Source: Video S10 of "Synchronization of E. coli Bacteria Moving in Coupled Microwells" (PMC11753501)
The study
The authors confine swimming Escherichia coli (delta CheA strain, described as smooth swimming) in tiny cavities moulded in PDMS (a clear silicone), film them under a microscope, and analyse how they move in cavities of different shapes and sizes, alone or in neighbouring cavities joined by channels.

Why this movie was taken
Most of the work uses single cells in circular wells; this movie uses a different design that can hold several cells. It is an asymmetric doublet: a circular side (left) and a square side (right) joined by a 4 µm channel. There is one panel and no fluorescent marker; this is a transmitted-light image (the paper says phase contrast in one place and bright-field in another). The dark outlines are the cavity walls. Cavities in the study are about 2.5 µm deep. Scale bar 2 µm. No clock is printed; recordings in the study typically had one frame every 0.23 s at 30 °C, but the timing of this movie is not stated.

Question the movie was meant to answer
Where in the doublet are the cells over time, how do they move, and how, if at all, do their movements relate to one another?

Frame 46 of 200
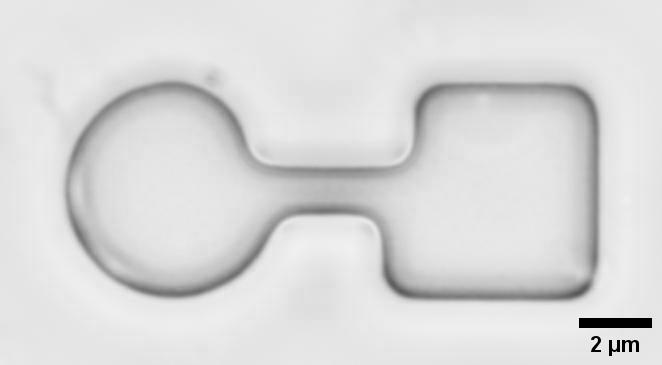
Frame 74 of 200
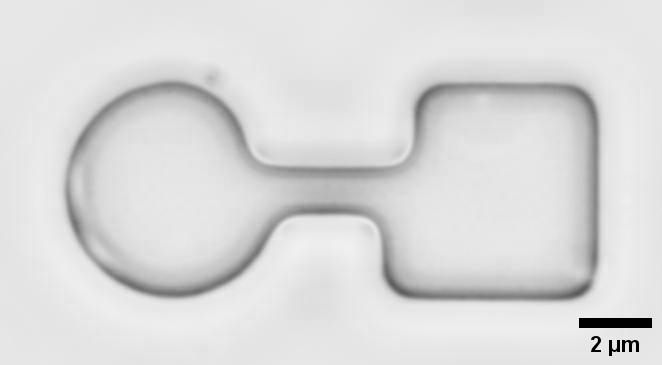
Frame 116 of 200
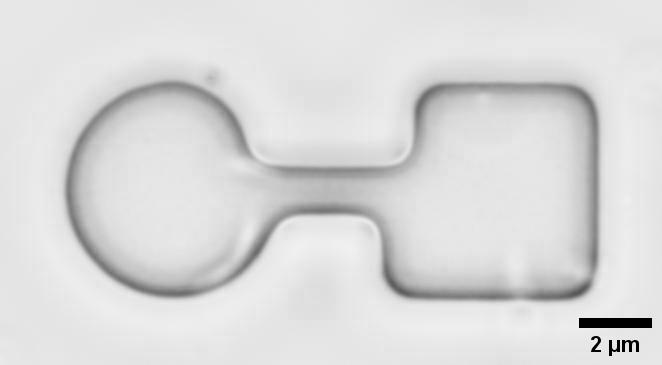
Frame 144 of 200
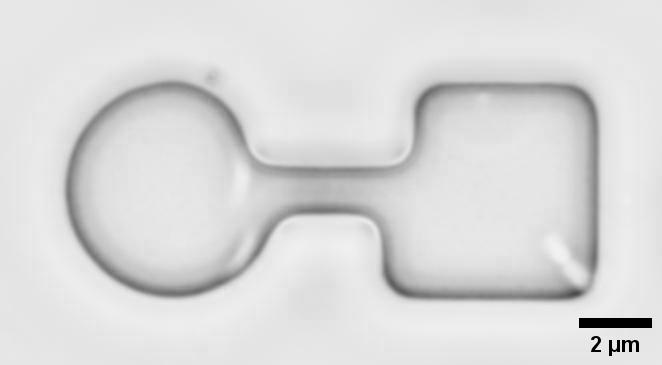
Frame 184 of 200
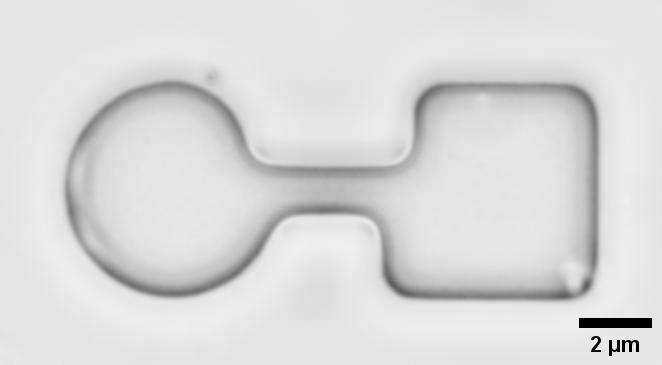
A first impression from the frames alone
The channel mouth acts as a once-per-turn stretch-and-reset gate on the pair's spacing. Seen: the gap stretches to about 55-80° as the leader crosses the unwalled arc and falls to about 30-45° when the leader slows on the wall beyond and the follower crosses fast. Inference: the opening perturbs the pair but may also regulate it, because a slow landing zone compresses any gap. So part of the apparent cell-cell locking could be made by geometry, although a pure delay felt equally by both cells would not erase a speed difference.

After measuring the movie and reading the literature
Side opening stretches a bacterial pair's spacing briefly
In one pair of bacteria chasing each other round a tiny chamber, the spacing widened at the side opening in 16 of 17 measured turns because both cells move faster there, but the time between them did not change on average, so nothing shows that the opening holds the pair together.

The test that would decide this, a pair of cells in a sealed circle, could not be run: none of the five other movies opened offers a usable pair. Everything below is one pair in one chamber.

Two smooth-swimming E. coli circle clockwise, one behind the other. Tracking shows them starting about 160 degrees apart, closing to about 45 degrees by frame 26 and staying together.

The reader's stretch is real. In 16 of 17 locked turns the gap peaks at the channel mouth, and that peak is the largest gap of the turn. The median is 42-45 degrees on the wall and 61 as the leader crosses. A synthetic pair of fixed spacing shows no such rise. The gap then returns to its wall value and rarely goes below it, so 'compression' is overstated. The leader does slow a little after landing: 34 degrees per frame, against 47-54 across the mouth.

The gate reading is not supported. If both cells follow the same speed map, the angular gap must widen where they are fast, with no change in the time between them. The median lag is 1.12-1.20 frames at every angle. Its net change across the mouth is +0.011+-0.060 frame over 17 turns. Departures from the usual lag grew, not shrank, across the mouth in 14 of 17 turns, or 11 of 17 with narrower limits, which is not significant. A weak effect remains possible.

Some results go against a simple 'the wall does it' account. One lap of the capture lost 0.51 frame at the mouth, and one excursion (turn 15) was finally removed, with overshoot, at the next mouth crossing. Over all turns, correction along the wall is not clearly significant (second half p=0.05). My own earlier idea that the mouth adds scatter fails: without the three largest turns the lag SD stays near 0.1, and two of those excursions kept growing on the wall.

In favour of an interaction independent of the mouth: before capture the follower's mean step was longer in all 6 wall sectors, one barely; the lag fell by 0.85, 0.87 and 0.24 frame along the wall in three laps; and 3 of 3 large excursions shrank on the wall. The mechanism is untested: contact, flagellar bundle or near-field flow at about 2.1 um.

Loose controls: 3 of 3 sealed chambers lack a sharp speed peak, and cells beside 0.5 um channels clearly slow in 2 of 4. The source paper describes this movie only as runners on a race track; Figures 1-4 do not show it.

Verdict: a real but ordinary spacing modulation; regulation by the opening is not shown.

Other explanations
(1) Mouth regulates the spacing (the reader). For: the leader slows to 34 deg/frame after landing while the follower crosses at 47-54; one lap of the capture lost 0.51 frame there and turn 16 lost 0.6-0.8; mouth change against entering lag is linearly -0.54, but Spearman -0.28, p=0.28. Against: no net change and no shrinking of deviations over 17 turns. 0.12.
(2) Mouth adds random scatter to the spacing (my first reading). For: lag SD rises from about 0.08 to 0.2. Against: with the three largest turns removed it stays at 0.08-0.10, and two of those three excursions (turns 11, 15) went on growing on the wall, to 100-120 deg; turn 20 rose on the wall alone. Not established; 0.2.
(3) Tracking or contrast artefact. Against: null test and by eye. 0.03.
(4) Geometry alone keeps two non-interacting cells together. Against: a shared map preserves lag and cannot remove the early speed difference; chance change of speed by the follower near frame 25, then equality over about 18 turns, is unlikely. 0.04.
(5) Longer-range flow coupling as in the paper. Not separable from contact here. 0.15.

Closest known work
Nearest: PMC11753501 (source, opened). Same movie and general claim of synchronous motion in one well. Left as new: the per-turn spacing, the lag and the speed map, in one pair.
PMC7214458 (opened, passages): cites about 20% slower E. coli swimming at a flat wall than in bulk, which fits faster motion at the unwalled mouth; no pairs.
PMC8092623 (opened, passages): E. coli follow side walls with occasional escapes; no pairs crossing an opening.
PMC12690114 (opened, passages): flow-coupled orbiting colloids, not on one shared track.
PMC10300678 (search abstract only): squirmer pairs at walls.
Searches 21, 22, 29-31, 33 and 37 found no equivalent measurement. Constant-lag spacing through a fast zone is elementary kinematics.

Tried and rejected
My first claim that the opening injects scatter which the wall removes was withdrawn: it rests on 3 of 17 turns, and two of those excursions kept growing on the wall. The wall slope (-0.77, r=-0.92) is not evidence of active correction, since regression to the mean gives the same. Sealed pairs in S1: two candidate wells viewed close up held one cell each, and most other flagged wells were judged only from kymographs. The first attempt at the count failed on a script error. Follower lap times in a check include two false values (6.7, 10.87) because that line did not drop bad frames; lag tables did. Absolute speeds are not given because the frame interval is not stated.

